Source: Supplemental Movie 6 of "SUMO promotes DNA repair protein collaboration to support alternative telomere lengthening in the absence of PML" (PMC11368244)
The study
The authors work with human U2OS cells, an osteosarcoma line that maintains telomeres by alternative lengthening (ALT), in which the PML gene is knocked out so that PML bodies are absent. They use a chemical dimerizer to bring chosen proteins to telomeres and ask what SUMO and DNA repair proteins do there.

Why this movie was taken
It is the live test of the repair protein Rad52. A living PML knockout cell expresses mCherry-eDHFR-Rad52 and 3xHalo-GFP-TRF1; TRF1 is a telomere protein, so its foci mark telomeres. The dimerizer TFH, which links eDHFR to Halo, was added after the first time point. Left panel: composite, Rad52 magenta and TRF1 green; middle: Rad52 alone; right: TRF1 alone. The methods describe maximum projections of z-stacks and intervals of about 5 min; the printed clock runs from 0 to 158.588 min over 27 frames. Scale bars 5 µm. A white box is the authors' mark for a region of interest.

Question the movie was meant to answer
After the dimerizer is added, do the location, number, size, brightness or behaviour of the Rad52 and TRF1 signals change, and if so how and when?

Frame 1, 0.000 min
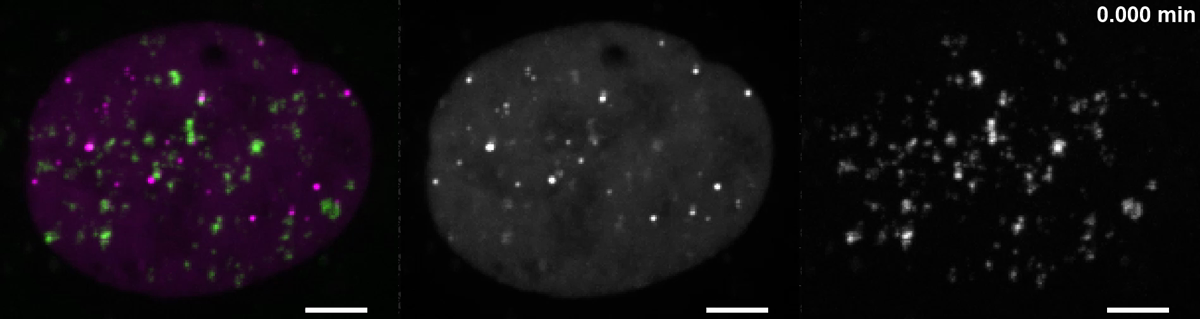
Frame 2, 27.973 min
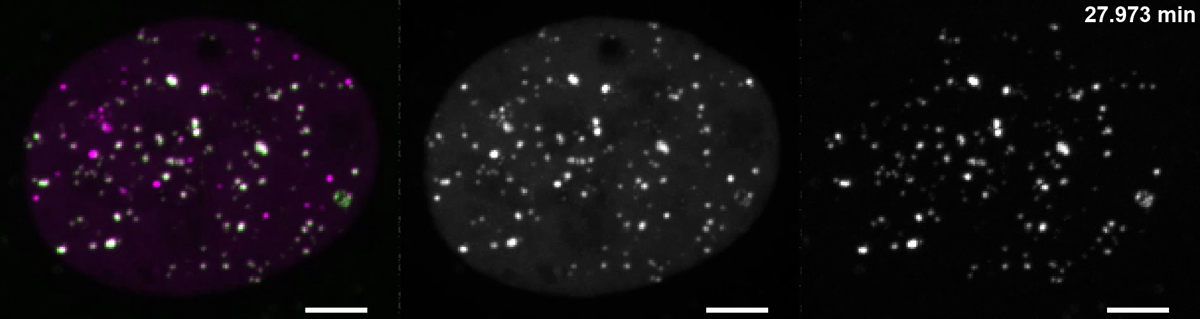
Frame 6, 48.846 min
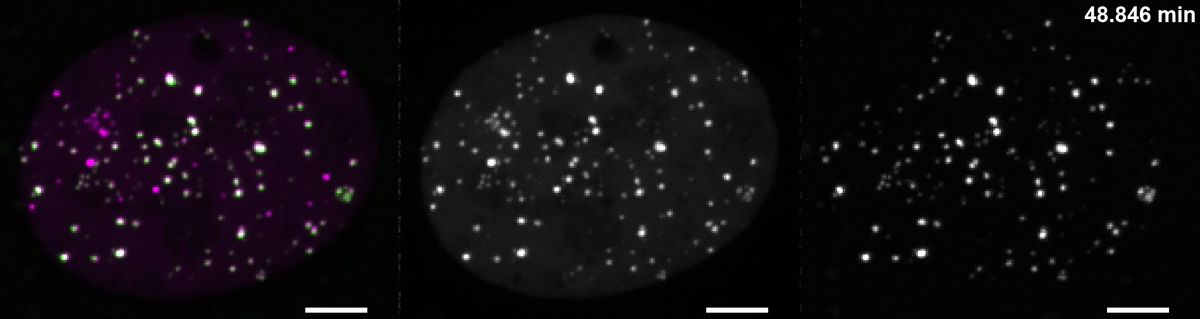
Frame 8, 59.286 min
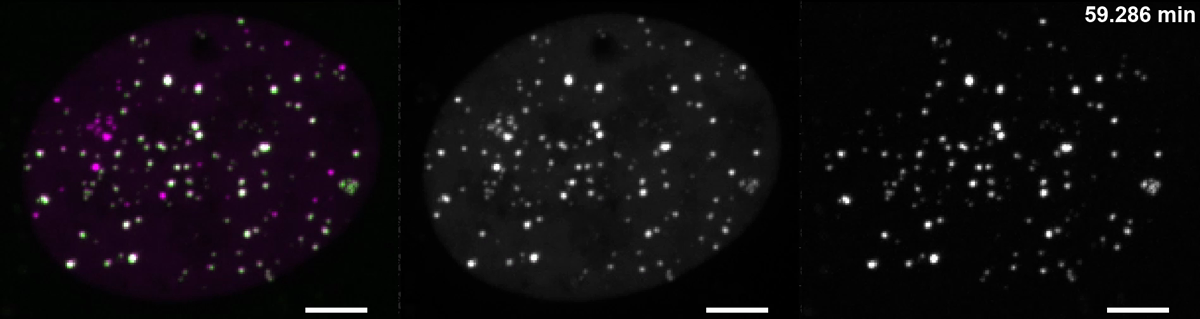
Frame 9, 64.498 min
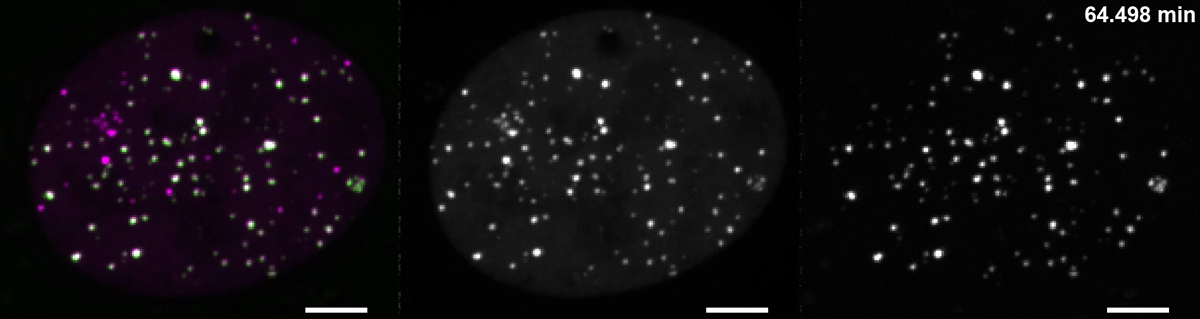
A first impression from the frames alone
Ragged TRF1 patches become compact foci after the dimerizer, except the Rad52-poor clump. Seen: at 0 min most TRF1 signals are irregular, multi-lobed patches; at 28 min they are round foci, with total TRF1 reported as similar. Rad52 foci are already crisp at 0 min. The one TRF1 structure that stays mottled is the one with little Rad52, an internal hint that Rad52 loading and compaction go together. Inference: Rad52 bridging may compact telomeric chromatin or join neighbours within each patch. A distinct possibility is that telomeres moved during the first z-stack, so a projection recorded one telomere at several places; the dimerizer would then have slowed telomeres rather than compacted them. Shared sample drift during the TRF1 stack is the dull explanation.

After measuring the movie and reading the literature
Ragged telomere patches become round after Rad52 recruitment
In the single cell filmed, fuzzy, lobed patches of a telomere protein seen in the only image taken before a linking drug had become small round spots by the next image 28 minutes later; five sister movies with other proteins (0 of 5) show no step of this size, and whether Rad52 caused it is untested.

The tests that would show Rad52 as the cause cannot be run on the published movies: there is one cell, one image before the dimerizer, no Rad52-free dimerizer control and no single slices. The two indirect tests went against it. In 0 of 5 sister movies does TRF1 start this ragged or sharpen this much, and after its step this cell only reaches the width the others have. Within the cell, foci with least Rad52 are just as narrow as the rest.

What is seen is solid for this cell. TRF1 sits in lobed patches at 0 min and in round foci at 28 min and after. Focus width falls from 0.48-0.53 to 0.37-0.38 um, and foci wider than 0.5 um fall from 43% to 7%. Whole-field TRF1 is constant within about 6%, and the number of peaks barely changes (109 to 105), so this is not the slow fusion the authors describe.

Is it imaging? Partly, perhaps. Frame 1 has a shared vertical bias, with a trace of it in the Rad52 foci, but a simulated common drift makes patches far more alike than observed, TRF1 is also wider horizontally, and Rad52 foci are sharp. Motion of single telomeres between slices should leave peaks and fitted widths unchanged, yet peaks rose in 9 of 10 matched patches. Published telomere diffusion is too slow. Against this, local sums fell by 10-31% in 9 of 10 patches, the direction smear predicts; clipping in frame 2 explains some of that, and blur within an exposure was not simulated. I put true extension at time zero at about 65%.

The mottled clump is a weak hint. It is one structure, it holds less Rad52 per TRF1 than most foci but does recruit some, and it contracts slightly.

The source paper shows this cell in Fig. 5B and says recruited proteins form bright, round foci. Fig. S8E (20 cells) plots sum intensity and number, never width, and intensity dips first. The nearest outside work opened, PMC8988007, shows telomeric condensates and induced coalescence; what remains new is only a measured shape step in one cell.

Verdict: the observation is real in 1 of 1 cells; Rad52-driven compaction is possible (about 30%), no better supported than a Rad52-independent change in that cell. Several pre-dimerizer stacks per cell, with eDHFR alone and oligomerization-defective Rad52, would decide.

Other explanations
(1) Real but Rad52-independent change in this cell (cell state, cluster opening, medium addition, the 28 min gap): about 35%. For: outlier first frame among 6 movies, no dose relation. Against: coincides with Rad52 loading. (2) Shared drift or vibration in the first stack: about 15%. For: axis R 0.41, p<0.001, shape corr 0.093 vs null 0.044; crisp Rad52 foci have var_y 3.70 > var_x 3.17 px2. Against: synthetic drift gives 0.63; frame 6 also exceeds its null (0.194 vs 0.169), so part of the excess is not special to frame 1; TRF1 is also wider horizontally (4.22 vs 3.71 px2); Rad52 foci sharp. (3) Telomere motion during the first stack: about 15%. For: local sums fell in 9 of 10 patches; blur within one exposure was not simulated, and slice timing is unpublished. Against: peaks rose in 9 of 10; simulation; published D mode 2.3e-4 um2/s with some foci over 10-fold faster, in a different cell line, is too slow; red-green offset scatter no larger than a dimmed control (SD 0.8/1.2 vs 0.7/1.1 px; weak test). (4) Display or gain change: about 5%; background and total nearly constant.

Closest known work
PMC11368244 (source, opened): same cell; reports bright round foci and fusion. Left as new: only the measured pre-to-post shape change at near-constant total TRF1, in one cell. PMC8988007 (opened, passages): nearest outside work; TRF1/TRF2 drive telomeric condensates and light-induced droplets make telomeres coalesce; no Rad52, no sharpening of ragged patches; notes that shelterin compaction is disputed. PMC5393052 (opened, passages): STORM, telomere size mostly unchanged without TRF1/TRF2; HeLa Rg 68-88 nm, far below these patches, so they are unlikely to be single ordinary telomeres (inference; U2OS telomeres can be longer). PMC2585561 (opened, passages): telomere diffusion, used against the motion rival. PMC7826288 (abstract only): TRF1 compacts a single telomere in vitro.

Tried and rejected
Identical patch shapes as the main cause (only a minor shared component). Motion between slices as the main cause, though falling local sums keep it alive. Rad52 dose predicting compaction: came out against; more Rad52 per TRF1 goes with slightly wider foci (rho +0.35, +0.20, +0.31 in frames 2, 3, 6), likely confounded by brightness. Slower telomeres after dimerizer: not testable, one pre-frame and failed registration over the gap (0.50 um residual, 34% matched); later movement is ordinary, about 0.17 um per 5 min vs about 0.15 in the SUMO3 mutant and 0.2 with BLM. Threshold dependence: brightness-matched widths agree. First script failed on an import.

